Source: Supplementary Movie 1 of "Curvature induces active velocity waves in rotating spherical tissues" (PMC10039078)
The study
The authors grow small balls of human mammary epithelial cells (MCF10A spheroids) inside a 3D extracellular matrix, film them live, track the nuclei in 3D, and compare the cell motion with a computer model of self-propelled particles, to ask how a spherical geometry affects collective cell migration.

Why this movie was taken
It is the raw microscopy example of the system. It shows one untreated spheroid, grown from a single cell over about 5 days to the order of 100 cells (typical radius about 15-40 µm). Nuclei carry GFP-NLS and appear white; cell outlines and the matrix are not labelled. The matrix contains Matrigel, with either alginate or collagen (the paper's text and methods differ). Single panel, confocal microscopy; whether each image is one optical plane or a projection is not stated. The printed clock runs from 00:00 to 24:10 h; the stated observation interval is 10 min. Some displayed frames are repeats. Scale bar 50 µm.

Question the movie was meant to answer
How, if at all, do the cells of a spheroid move over about a day, individually and relative to one another?

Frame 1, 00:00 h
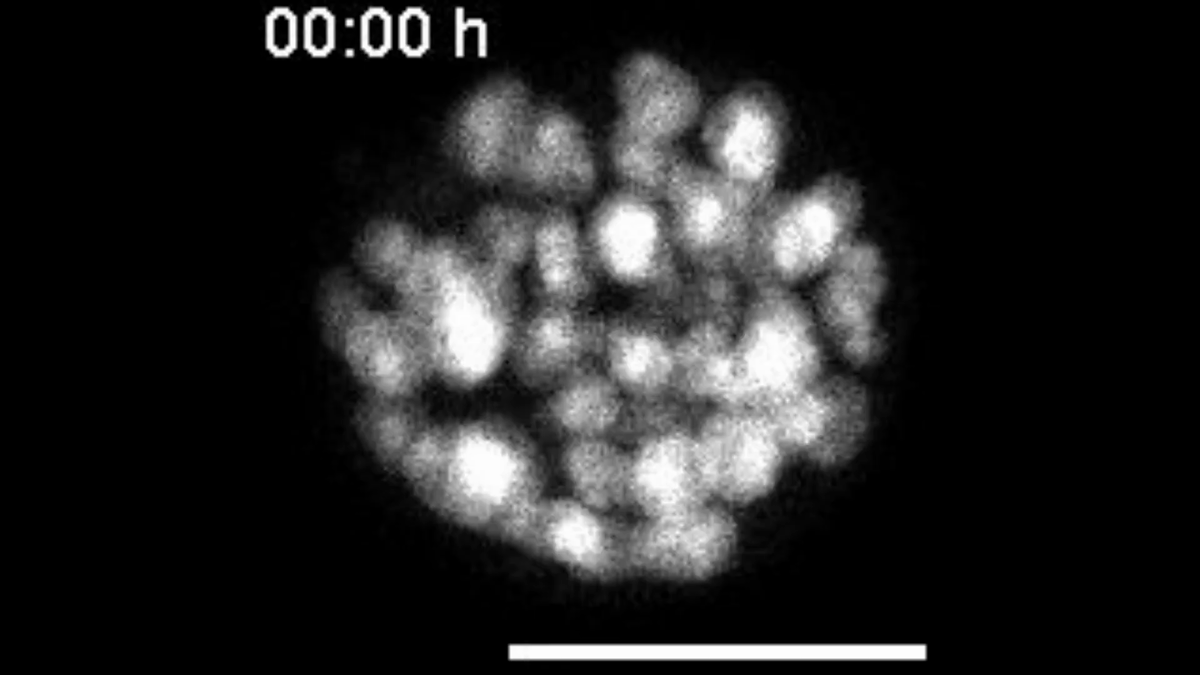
The spheroid is a small clonal epithelium, grown from one MCF10A cell over about five days. In other work, these non-tumorigenic mammary cells adhere to one another through E-cadherin junctions and grip the laminin-rich matrix through integrins. Actomyosin and protrusions supply the force to crawl, while outer cells tend to polarise against the matrix and inner cells may later die to open a lumen. Because the outer layer is a closed surface with no free edge, cells that move must circulate, exchange neighbours or stay caged. The movie probes which of these happens, and whether neighbours coordinate.

At the start the cells form a compact, roughly round cluster about 65-70 µm across, near the upper end of the typical size. Some 30 or more nuclei can be made out, rounded to oval and mostly 8-10 µm wide, and none has visibly left the group. Their GFP-NLS differs strongly in brightness, probably through unequal expression, although depth and overlapping nuclei also contribute; this makes the brightest ones useful landmarks. The reporter is confined to nuclei, so the dark gaps could be cytoplasm or space, and they do not establish a lumen. No nucleus is clearly in mitosis. One frame cannot reveal motion.

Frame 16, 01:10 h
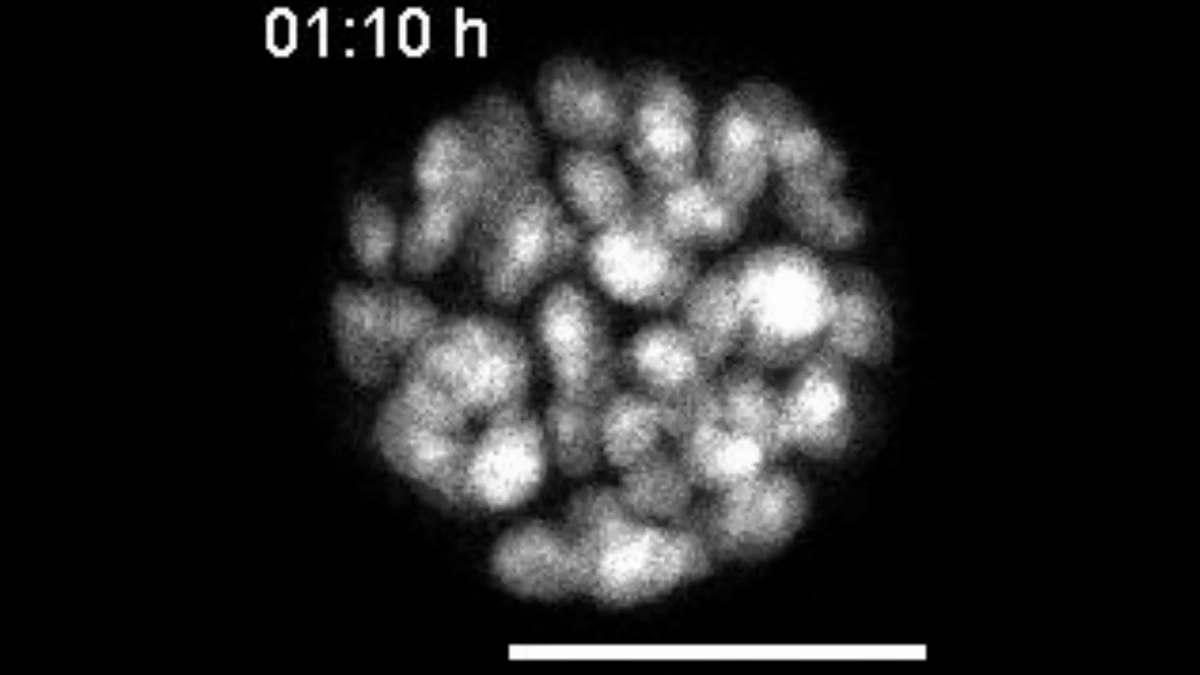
The cells are circulating together, so the spheroid is turning within its matrix rather than holding its cells caged. Bright landmark nuclei on opposite flanks move in opposite directions, down on the left and up on the right, while those along the bottom move right and those along the top move left: a counterclockwise turn that stage drift cannot mimic. Peripheral nuclei travel roughly 7-21 µm in 70 min, whereas two bright nuclei near the centre shift only about 3-4 µm, as expected around an axis running roughly along the line of sight.

The motion is steady, and followed neighbours largely keep their order. It is not perfectly rigid, however: lower-left nuclei sweep nearly 50°, many others 20-30°. Axis tilt, depth or sliding between cells could explain this, and tilt might also bring nuclei into the upper-left gap. Probably outer cells crawl on matrix through integrins while junctions align and couple them, but neither is labelled. The outline remains compact, without visible escape.

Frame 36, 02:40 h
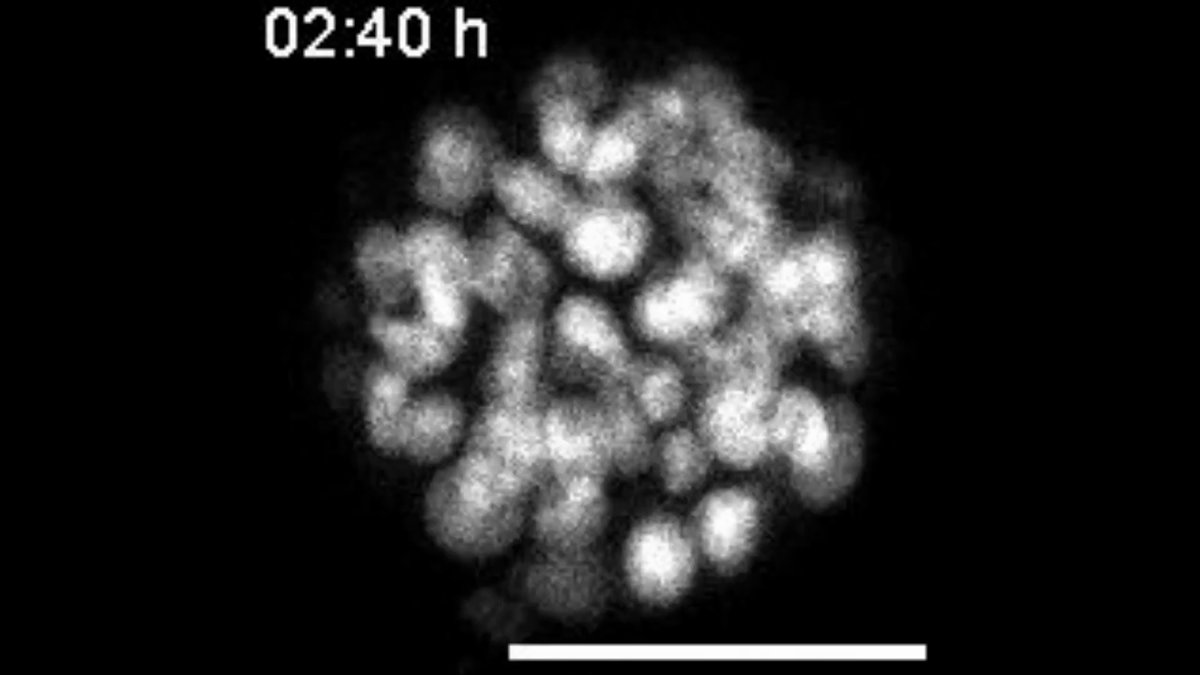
The spheroid keeps turning counterclockwise, but more slowly, at about 10 degrees per hour compared with about 17 during the first 70 min, and less evenly than a disc would. Nuclei along the top travel about 12-14 µm leftward in 90 min and those on the left flank descend about 11 µm, while the two brightest bottom nuclei barely circulate and close from about 18 to 10 µm apart. Right-flank and bottom cells have slowed most, so the axis has probably begun to tilt away from the line of sight, carrying some cells through depth, although local sliding could also contribute.

Near the centre, two small adjacent nuclei drift together about 5 µm and an elongated nuclear profile swings counterclockwise, so these neighbours turn as a unit, probably held by cell-cell adhesion. The brightest right-flank nucleus becomes broad and dim by 01:50 and most likely leaves focus.

One bottom cell may enter mitosis. Its compact nucleus loses roughly half its brightness between 01:40 and 02:00 and spreads into a dim patch about 13 µm wide, while its neighbours stay bright. Nuclear envelope breakdown, which would release GFP-NLS into the cytoplasm, fits this, though loss of focus could look similar. By 02:40 the patch is brightening and drawing in, but no daughters are visible.

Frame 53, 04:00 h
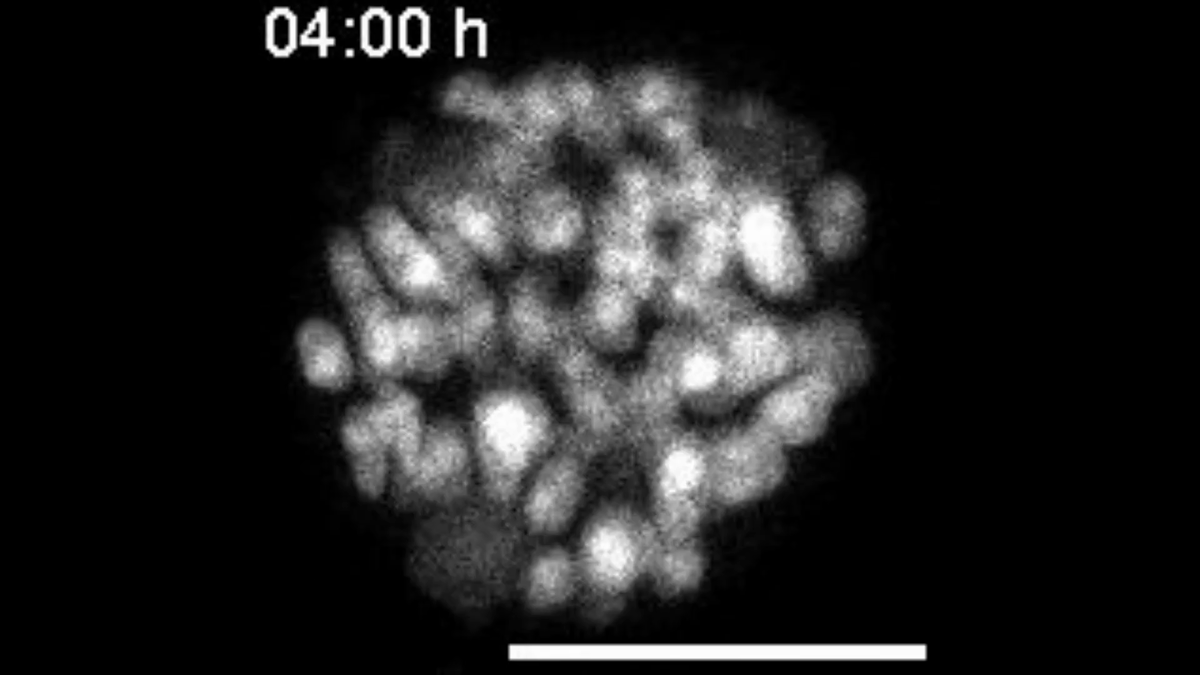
The spheroid turns still more slowly in the image plane, at about 6 degrees per hour, and begins to roll through depth, so cells near the centre no longer stay put. Nuclei along the top travel about 9-11 µm leftward in 80 min, a central landmark moves about 8 µm up and left, and the bright bottom pair, which moved rightward early on, now moves leftward. Part of this is a shift of the whole cluster, whose two flanks move about 2-3 µm left after 03:00, but that cannot explain the upward travel or the different speeds. Central landmarks dim while others brighten near the left edge and lower left, as if carried through depth. The axis is probably tilting as the balance of outer-cell traction changes; local sliding may contribute. Many neighbours still travel together, so coupling persists.

The bottom dim patch resolves by about 03:10 into a compact nucleus lying against a similar one. They could be daughters, although the second may be a neighbour already there.

Between 03:30 and 03:40 a compact lower-left nucleus loses about half its brightness and gives way to a dim patch about 13 µm wide, still present at 04:00, while its neighbours stay bright. So abrupt a change makes nuclear envelope breakdown in mitosis likelier than slow loss of focus.

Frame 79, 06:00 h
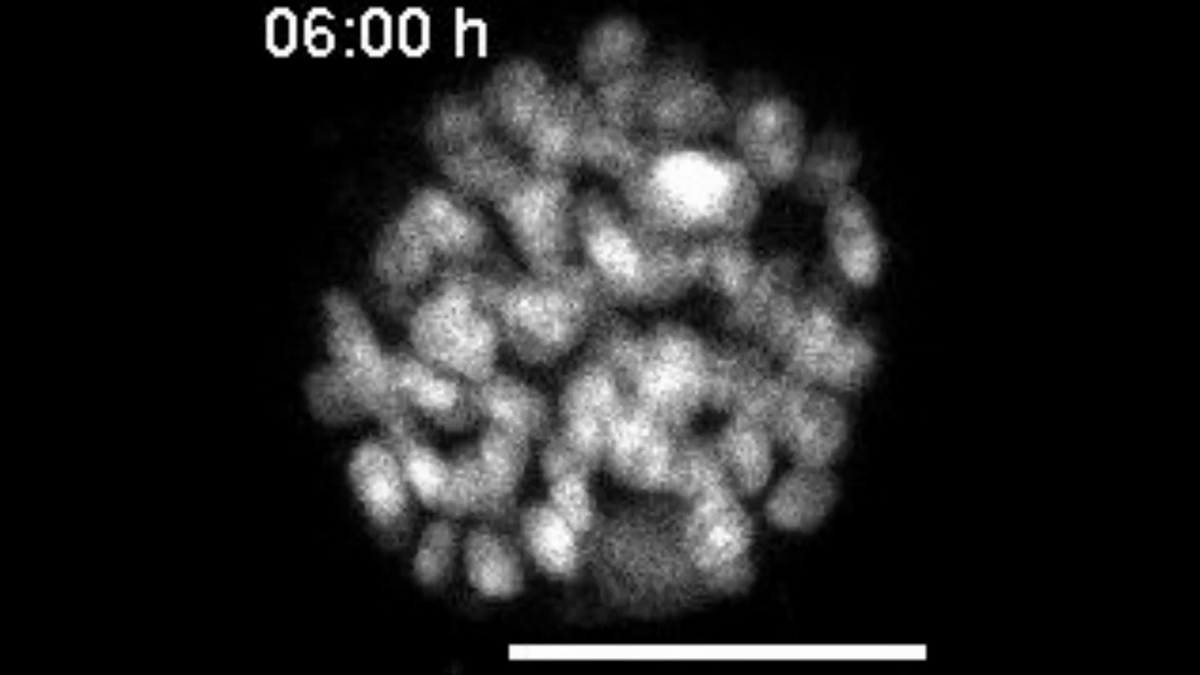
The spheroid now mainly rolls, with only a modest counterclockwise turn on top. Cells across the middle climb up and left at about 10 µm per hour, whereas the turn runs at about 4-10 degrees per hour and fades almost to nothing after 05:40. A nucleus on the left rim barely moves until 04:40, then descends, covering about 17 µm in all, and from 05:00 a right-rim nucleus climbs about 9 µm in an hour. The bright left-hand landmark rises most likely about 10-14 µm while its rim neighbour descends. A tilted, shifting axis could produce these opposed paths, although sliding between cells remains possible. Outer-cell traction probably drives the motion, and no cell visibly leaves.

The mitosis reading gains support. The lower-left dim patch narrows from 04:20, is two-lobed by 04:50 and separates into two abutting nuclei by 05:00, which are plausible daughters. A bottom nucleus, compact until 05:50, disperses into a broad patch by 06:00. Another patch, about 14 µm wide, occupies the lower right from 04:40 to 05:20 and gives way to a compact nucleus by 05:40, but it appears where no nucleus was in view, so rolling may have carried that cell in. The spheroid thus probably divides while rotating, though overlap and movement through depth could contribute.

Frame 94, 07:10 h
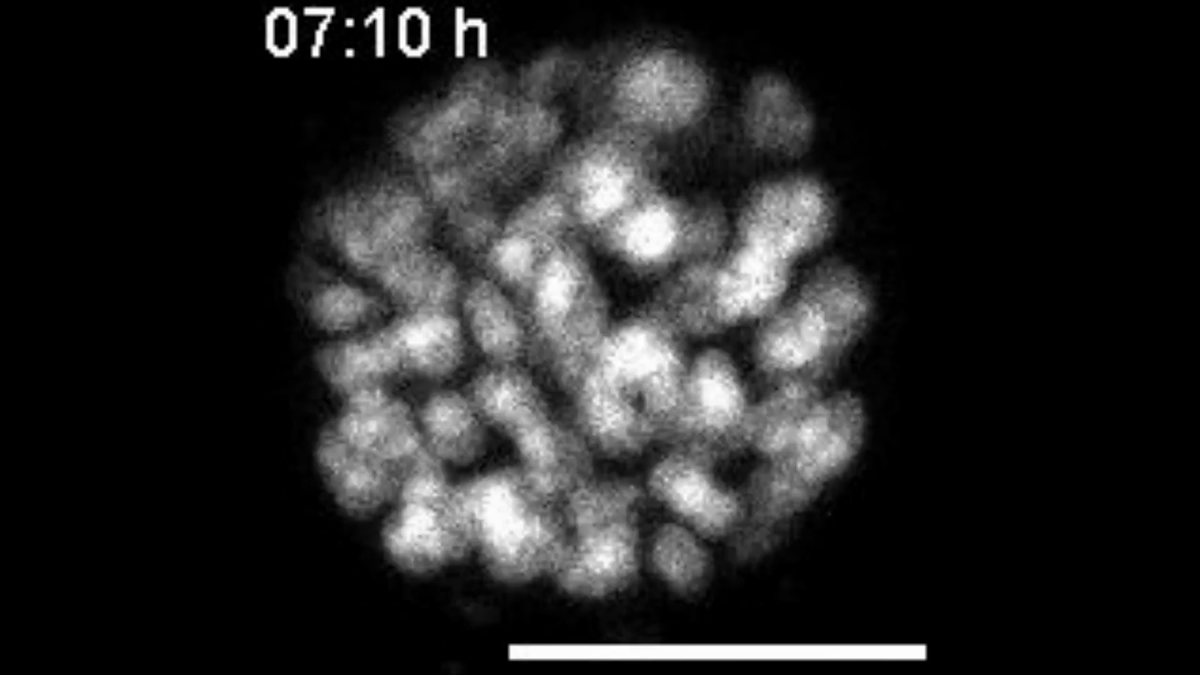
The spheroid is rolling more than turning in the image plane, and from about 06:40 many cells move faster. Two neighbouring central nuclei travel about 10 µm up and left in half an hour while keeping almost the same spacing, so they are carried as a unit. A weak counterclockwise turn of about 7-10 degrees per hour returns from 06:20: right-flank nuclei climb about 6-8 µm, while the left rim nearly stops descending and some lower-left cells rise. Upper-rim nuclei travel left more than up, so opposite flanks differ too much for simple drift. The rotation axis has probably tipped closer to the image plane as the balance of outer-cell traction shifted, with adhesion keeping neighbours together.

The bottom dim patch lasts until 06:20. By 06:30 a compact nucleus lies at each of its two ends, about 13 µm apart, as expected if GFP-NLS re-enters two daughter nuclei at the end of mitosis. One of them may instead be a neighbour already beside the patch at 06:10, so the pair is not secure. Rolling could also bring other nuclei into focus, as probably happens with the bright nucleus appearing above centre by 06:50.

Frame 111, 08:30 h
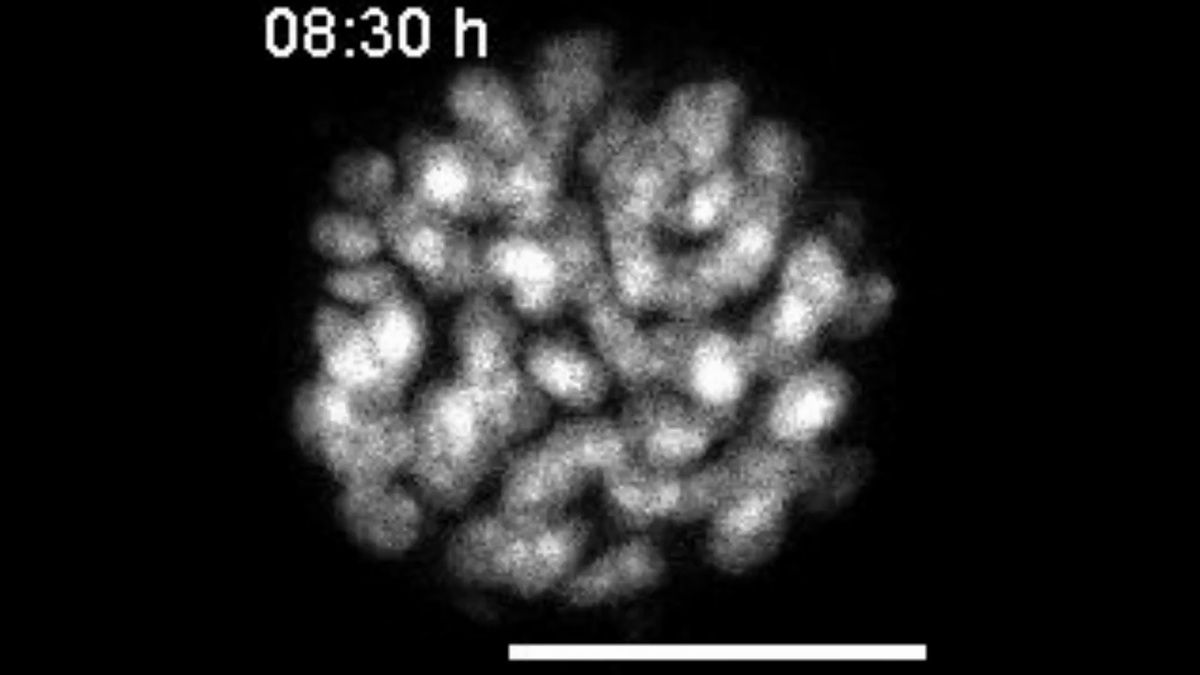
The spheroid now rolls as one body. Most followed cells stream up and to the left, whether on the flanks or in the middle. A bright upper nucleus travels about 16 µm in 80 min, central nuclei cover roughly 8 µm from 07:40, and the right-flank cells climb too. The boundary does not travel with them, so this is not drift. Instead, nuclei at the top edge fade as they move on, while fresh ones emerge along the bottom as a nucleus above them rises about 7 µm. Cells are probably coming over one edge and leaving over the other, which strengthens the reading of an axis tipped close to the image plane.

No oppositely moving layer is evident, so the nuclei seen probably lie mainly on one side of that axis. A central pair keeps about 6 µm spacing from 07:40 to 08:00, consistent with adhesion carrying neighbours together. Sustained outer-cell traction probably drives the roll. No division can be identified with confidence, and no cell visibly escapes.

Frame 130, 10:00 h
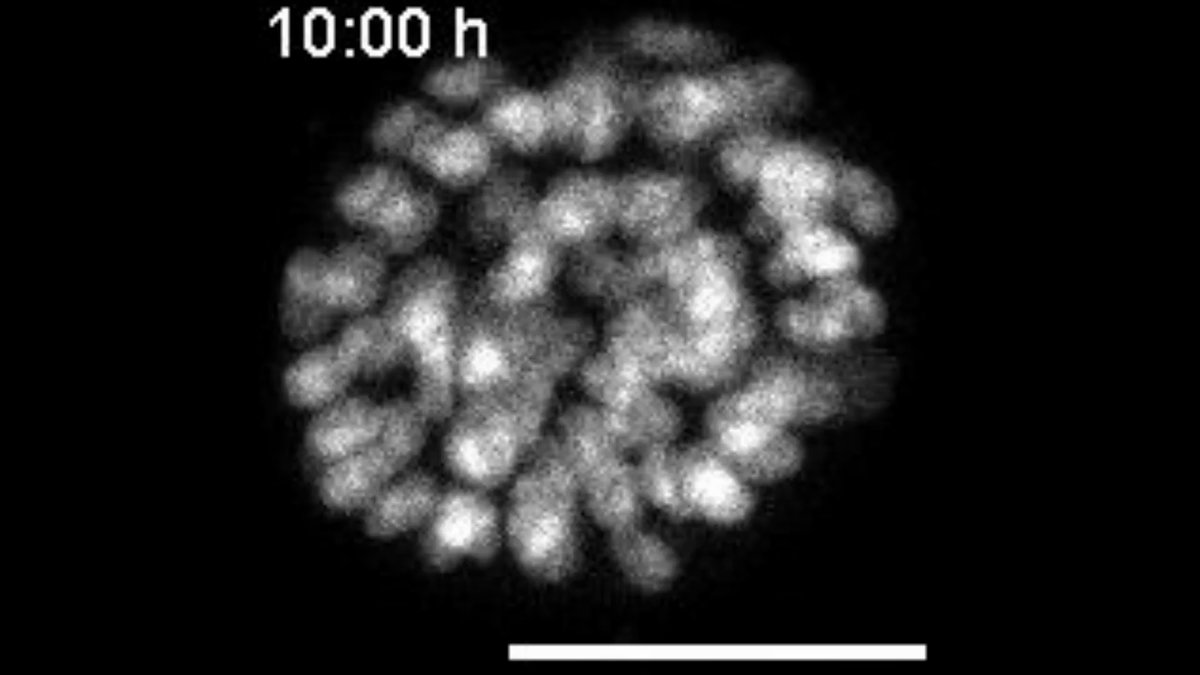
The spheroid keeps rolling, and its cells now appear as an outer layer of nuclei around an inner group. Upper right-flank and top nuclei climb about 13 µm in 90 min. Two central neighbours move about 10 µm up and left from 09:20 while staying roughly 11-14 µm apart, consistent with adhesion carrying them together. Lower-left rim nuclei hardly move and a right-rim nucleus slips slightly downward, so the axis probably runs between those flanks, close to the image plane, although local sliding could contribute.

A dark arc opens beneath the upper cells by 09:20 as faint inner nuclei appear, then sharpens by 10:00. Rolling has probably exposed an existing shell and core. The arc could be unlabelled cytoplasm or space, and nuclei still occupy the centre, so it does not establish a lumen.

Two slender lower-left nuclei lie side by side from 09:20 to 09:40. They could be recent daughters, but no preceding mitosis is traceable.

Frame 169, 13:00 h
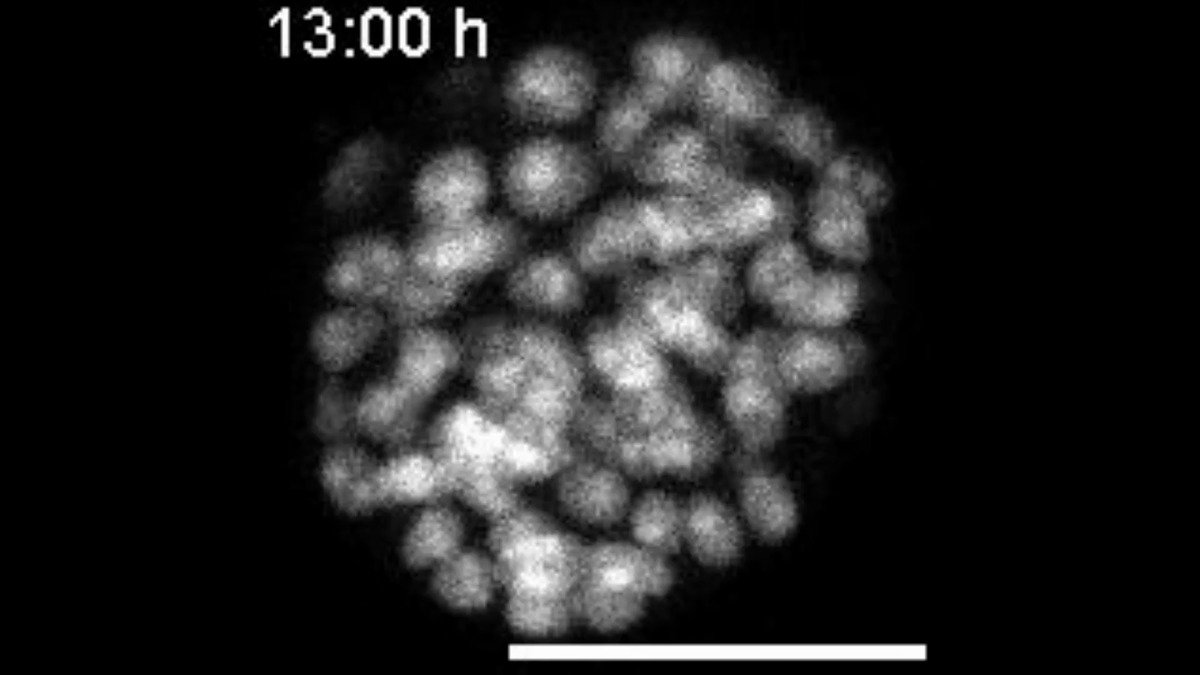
The spheroid keeps rolling and also regains a strong counterclockwise turn, so its axis swings from near the image plane to an oblique one. In-plane turning is slightly clockwise until 10:20, reaches about 11-17 degrees per hour between 11:10 and 11:50, and 16-25 from 12:00 onward. By then right-flank cells climb about 15 µm per hour, left-rim cells descend about 7, top cells move left and bottom cells move right, while the middle still streams up and left at about 15 µm per hour. The cluster stays compact, about 70 µm across, so outer-cell traction probably circulates cells rather than dispersing them, and a change in its overall direction would shift the axis.

Three neighbouring cells most likely cross the whole face between 10:00 and 13:00, from the lower right to the upper left, each travelling about 40-48 µm. Two of them stay 7-8 µm apart until 11:30, then separate to about 14 µm. Their shared path fits adhesion between neighbours; the widening could be sliding, or simply a spheroid surface turning face-on.

The dark arc breaks up by about 10:30, so it gives no support for a stable lumen.

A broad left-rim patch at 11:00-11:30 forms as several nuclei crowd together, without an abrupt dispersal of GFP-NLS, so the two slender nuclei there at 12:00 are more likely overlapping neighbours coming apart than daughters.

